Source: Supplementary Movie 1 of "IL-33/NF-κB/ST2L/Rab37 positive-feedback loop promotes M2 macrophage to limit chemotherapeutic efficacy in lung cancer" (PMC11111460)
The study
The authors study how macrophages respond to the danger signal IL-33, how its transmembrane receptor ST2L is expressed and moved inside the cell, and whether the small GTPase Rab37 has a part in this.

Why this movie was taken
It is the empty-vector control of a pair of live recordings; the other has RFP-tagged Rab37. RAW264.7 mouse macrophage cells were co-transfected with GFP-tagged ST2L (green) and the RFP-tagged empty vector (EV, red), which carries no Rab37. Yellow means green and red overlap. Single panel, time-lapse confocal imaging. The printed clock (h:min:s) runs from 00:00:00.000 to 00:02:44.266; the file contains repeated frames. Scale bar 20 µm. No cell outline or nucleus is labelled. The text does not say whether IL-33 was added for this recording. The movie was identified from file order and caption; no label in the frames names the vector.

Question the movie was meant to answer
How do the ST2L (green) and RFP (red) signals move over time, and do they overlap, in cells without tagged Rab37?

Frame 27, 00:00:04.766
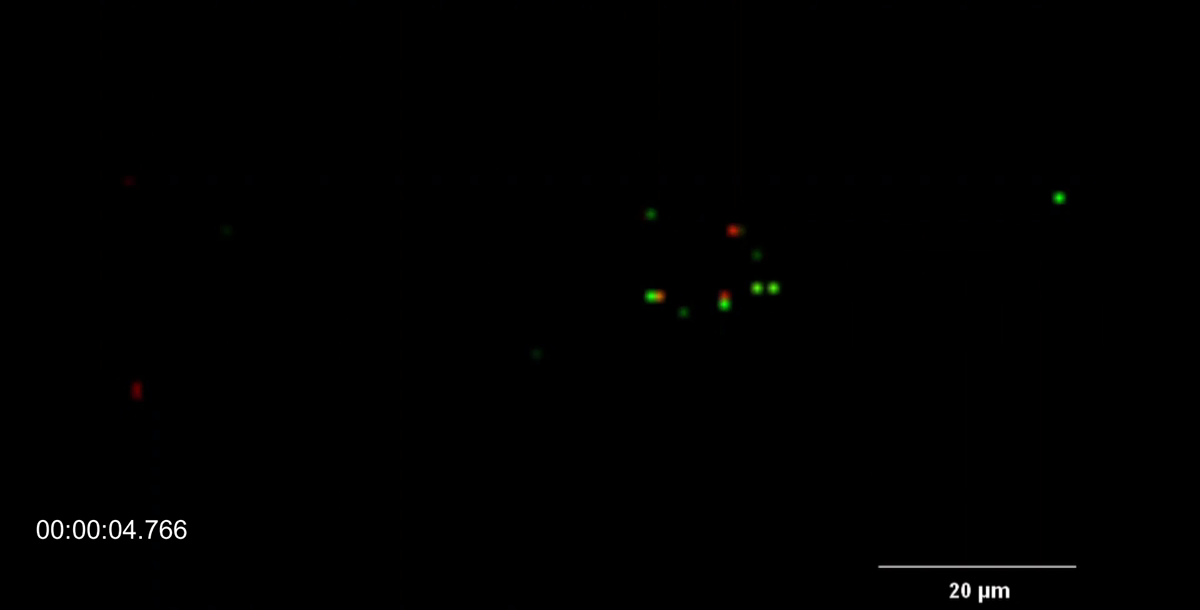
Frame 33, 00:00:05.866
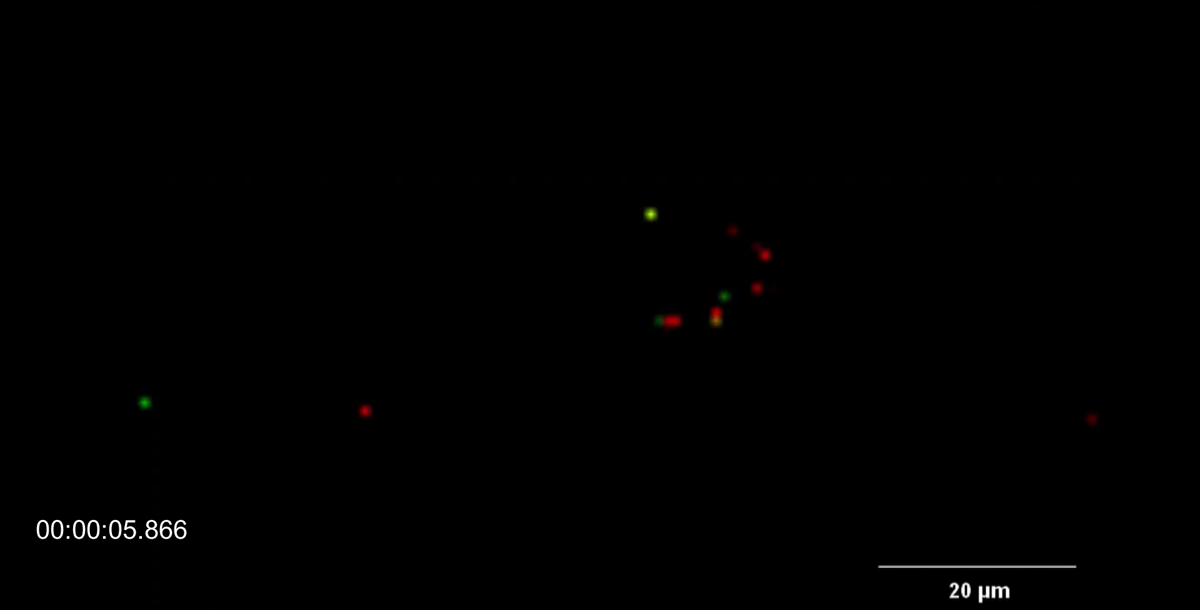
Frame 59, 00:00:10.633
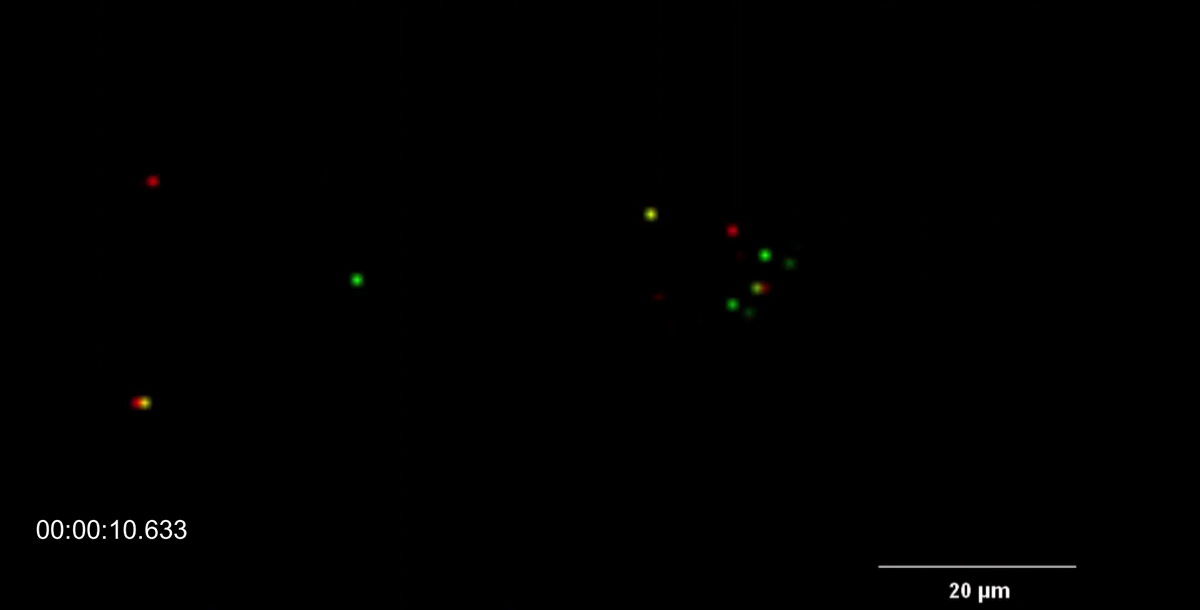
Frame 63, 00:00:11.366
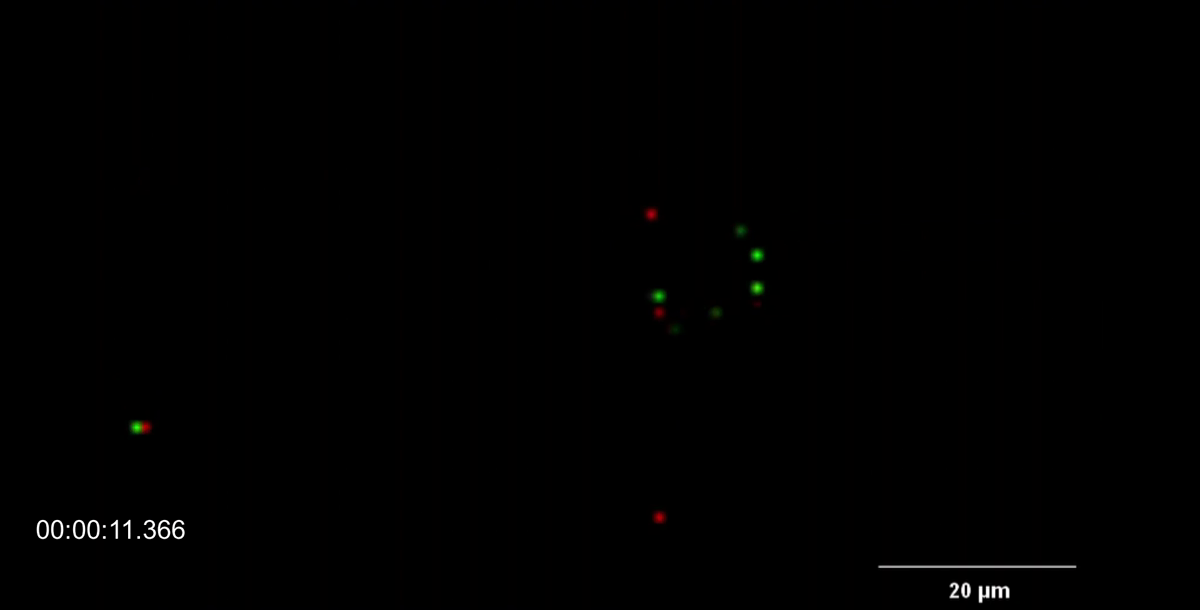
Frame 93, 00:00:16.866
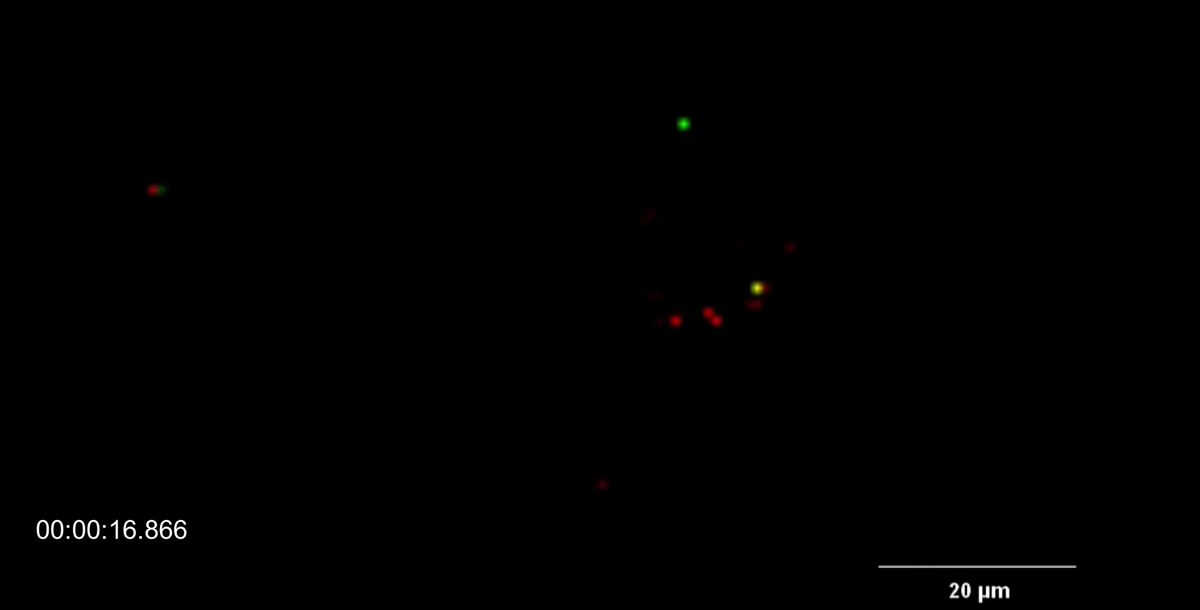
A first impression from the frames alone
Two far structures move apart, which could mark opposite edges or ends of a spreading second cell. The notes follow single far structures but do not compare their directions. Where both are visible in one frame, their separation grows: about 21 µm at 4.8 s, 22 µm at 10.6 s, 28 µm at 93.1 s and 33 µm at 104.1 s (my estimates from the contact sheets). The upper site then continues upward to about 117 s, while the lower site lies low again at 107.8 s. Stage drift moves everything the same way and cannot separate two sites. At tenths of a µm per second or less, this is slow for sustained microtubule transport but possible for cell edges, protrusions or slow organelles. One guess is that a second macrophage elongates or spreads and carries ST2L/RFP-positive compartments at its two ends. Two separate cells or processes moving apart would look the same. At the end 33 µm is long for a rounded RAW264.7 cell, so elongation or two cells is likelier than one round cell.

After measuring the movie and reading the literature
Two faint far spots separate, cause unknown
In one movie, two faint flickering two-colour spots far from the main cell really do end up farther apart (about 21 to 37 µm in under two minutes), but they lie near the image edge with no visible cell around them, so the movie cannot tell a stretching cell from two separately moving objects.

What cannot be tested comes first. No cell outline or transmitted light covers the left of this field, the background is clipped to black, and neither object can be followed across gaps of tens of seconds. Cause and mechanism are therefore untested, and everything below concerns one pair of sites in one movie.

The observation itself holds. In 120 unique scans the upper and lower far sites gave 25 and 26 detections, where scattered dots predict about two and one, and both colours occur far more often than in those dots. In 4 of 4 scans showing both, separation rises in order: 21.1, 22.5, 27.5 and 33.4 µm. Near-simultaneous pairs reach about 37 µm. Each trend holds in either colour and at higher thresholds, and weakens in wider boxes. Time permutation rejects random sampling of fixed structures. The main cell neither shifts nor expands to match, and its own boxes never show such trends, although dots of a cell in the Rab37 movie do.

Whether the sites are ends of a spreading cell cannot be told. I compared them in the two windows with at least five detections each. In one, the first half minute, only the lower site moves outward. In the other, around 81-110 s, both move outward together, the upper at 0.15 and the lower at 0.32 µm/s. The second result went against my earlier reading that they move independently, and I have withdrawn that as a finding. The lower site probably starts again from a higher position between scans 42 and 67 (p = 0.03, seven against four detections, chosen after looking), but that could be another object. A late upper dot also lies lower again.

Separately moving compartments remain my leading guess, at about 45%: the net speeds suit organelles that run, pause and reverse. Spreading cells or processes get about 22%; the speed seems fast for sustained spreading, but I found no value for these cells. Particles get about 20%: the lower site's motion is compatible with isotropic diffusion, the upper site's is not. Framing adds doubt: image data begin at x = 97 pixels, which the lower site touches, so separation cannot be read as cell length.

The Rab37 movie shows no separating pair (0 of 1). The paper treats only colocalisation; Fig. 2F shows one cell, and the supplements add nothing on far sites. The nearest opened paper, a review of endosome motion, already covers this kind of movement. What is left is one unexplained instance.

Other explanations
1. One cell (or two cells or processes) spreading apart, as the first reader guessed: about 22%. For: separation rises in 4 of 4 shared scans; both move outward together in 1 of 2 windows; both in a narrow x band. Against: only one moves in the other window; lower site's probable return (p=0.03, 7 against 4 detections, post hoc); 0.15-0.3 µm/s (9-19 µm/min) seems fast for sustained spreading, from general knowledge only, as no RAW264.7 value was found. Image data span only x 97-1105 px and the lower site reaches x=97, so cell length cannot be read.
2. Loose or tethered particles: about 20%. The lower site does not differ from isotropic Brownian motion in its y/x spread (p 0.26-0.32); the upper does (p 0.005-0.023), though flow or tethering could do this.
3. Local focus change across a sloping unseen cell: about 8%. The main cell shows no radius trend, which excludes only a large global change.
4. Random sampling of fixed structures, noise or codec: about 3% (rejected). 5. Stage drift or zoom: about 2%.

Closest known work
PMC4071412 (opened at passages), nearest: review of endosome dynamics; runs of several µm with pauses and reversals. Same: intermittent multi-µm movement. Differs: long runs average up to 1-2 µm/s; other cells and markers.
PMC8690922 (opened at passages): RAW264.7 with GFP-CHI3L1 and RFP-EV or RFP-Rab37; EV signals "barely moved" by TIRF, which does not fit the motion here. Differs: other cargo, near-membrane imaging.
PMC6750930 (opened at passages): macrophage filopodia and lamellipodia extend and retract and leave particles behind. Differs: 5-min intervals, about 30 nm particles, no ST2L.
PMC9452499 (title and abstract only): bidirectional lysosome transport.
Left as new: only that one pair of such sites separated in this one movie.

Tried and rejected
Random sampling of fixed structures (rejected). Drift or zoom (rejected). A dim cell body in projections: none seen, but the background is clipped to black, so uninformative. My first claim that the two sites never move together: withdrawn after the window test. One steady line for the lower site: fits worse than three passes, with windows chosen by eye. Isotropic Brownian motion: rejected for the upper, not for the lower site. Literature searches found no paper on this event.

